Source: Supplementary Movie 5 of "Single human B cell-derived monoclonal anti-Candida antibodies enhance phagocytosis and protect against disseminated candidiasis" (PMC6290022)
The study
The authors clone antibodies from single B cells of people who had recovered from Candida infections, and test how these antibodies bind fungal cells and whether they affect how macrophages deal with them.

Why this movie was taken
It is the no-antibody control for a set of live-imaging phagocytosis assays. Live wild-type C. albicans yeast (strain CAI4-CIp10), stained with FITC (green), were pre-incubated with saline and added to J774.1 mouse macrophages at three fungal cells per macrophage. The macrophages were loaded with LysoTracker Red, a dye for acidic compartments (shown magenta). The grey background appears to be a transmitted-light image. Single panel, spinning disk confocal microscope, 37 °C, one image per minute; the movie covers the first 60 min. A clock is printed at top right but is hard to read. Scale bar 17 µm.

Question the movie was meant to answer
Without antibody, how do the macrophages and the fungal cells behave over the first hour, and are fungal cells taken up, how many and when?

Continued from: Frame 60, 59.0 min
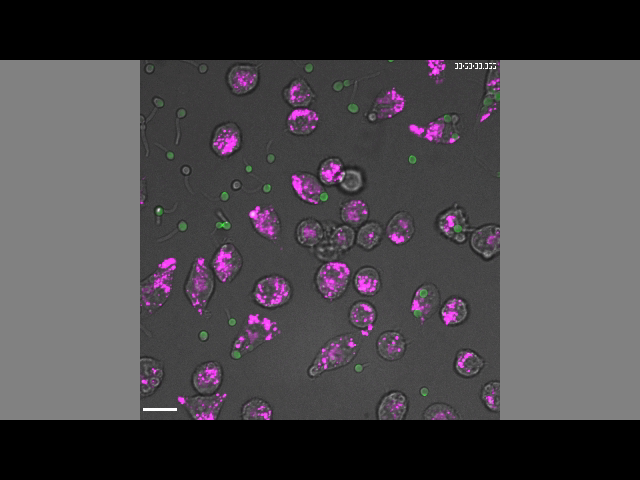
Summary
Without antibody, J774.1 macrophages meet *C. albicans* by reaching out for it, probably through lectin-type receptors and actin-driven protrusions. For the first 12 min or so, most polarised, ruffled and touched yeast but let go. Even so, the first capture that can be followed runs from 1 to 3 min, with the yeast carried inside by 7 min and LysoTracker gathering around it from 4 min, and a budding pair was taken at 7–11 min. Probable captures then became more frequent: at 14–16, 18–20, 24–25, 28–33 and 33–39 min, followed by the clearest at 40–42 min, when a macrophage drew in a whole germ-tube-bearing cell. Uptake slowed around 43–47 min and resumed at 48–58 min. Engulfment often took one to four minutes once begun, but one germ tube was gripped from about 30 min and its closure was still doubtful at 59 min. In other work with J774.1 cells, wild-type *C. albicans* took 6.7 min on average from contact to engulfment (PMC3305454). Meanwhile the fungi filamented: FITC-poor tips were visible by 8–14 min, germ tubes by 18 min and common by 32 min, and many germ-tube-bearing cells stayed free.

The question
The movie answers this partly. It shows that uptake occurs without antibody: I count roughly 20–25 probable capture events among about 35 macrophages, two of them before 14 min, some involving two or three fungi. The strongest evidence is at 1–7, 18–21, 28–33, 33–35 and 40–42 min, where the fungus can be followed from outside to inside. Behaviour is clearer: macrophages probe and often fail, as at 6–9 min, while free fungi form germ tubes, seen at 32, 47 and 59 min. An exact count is not possible, because FITC fades with focus as well as perhaps with acidity, cells overlap, and fungi enter and leave the plane. One control movie also cannot show what antibody changes.

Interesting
1. Several captured fungi lost FITC within one to four minutes while their outlines stayed visible inside the macrophage, yet LysoTracker gathered only in patches, most clearly around the first capture. Acid quenching is plausible, but fungi outside also lose FITC with their outlines still visible, so confidence is low to moderate. In other work, LysoTracker staining around live wild-type fungi in J774.1 cells was weak, and live cells delayed phagosome maturation (PMC4324242). The one yeast that stayed bright under a macrophage did not move with it and was probably only overlapped. Test with z-stacks, a pH-sensitive fungal label, LAMP1 and killed yeast.

2. Macrophages seem unequal: one took three yeast (1–7, 29–31 and 33–37 min), at least four others took two or more, and many neighbours took nothing visible. Receptor level, activation state or simple access to prey could explain this. Confidence is moderate for the variation, low for its cause. Test by tracking contacts and uptakes per cell, with dectin-1 and mannose receptor staining.

3. Fungi shifted 2–3 µm in a minute for the first 12 min, about 0.4 µm by 18–21 min and 0.1–0.2 µm from 24 min, and many kept their places to 59 min as their germ tubes grew. Settling and adhesion coincided with the rise in captures: a still target may be easier to cover, yet a stuck one harder to reel in. Confidence is high for the loss of movement, low for its effect. Test with gentle flow, adhesin mutants (such as *als3*) and non-filamenting strains.

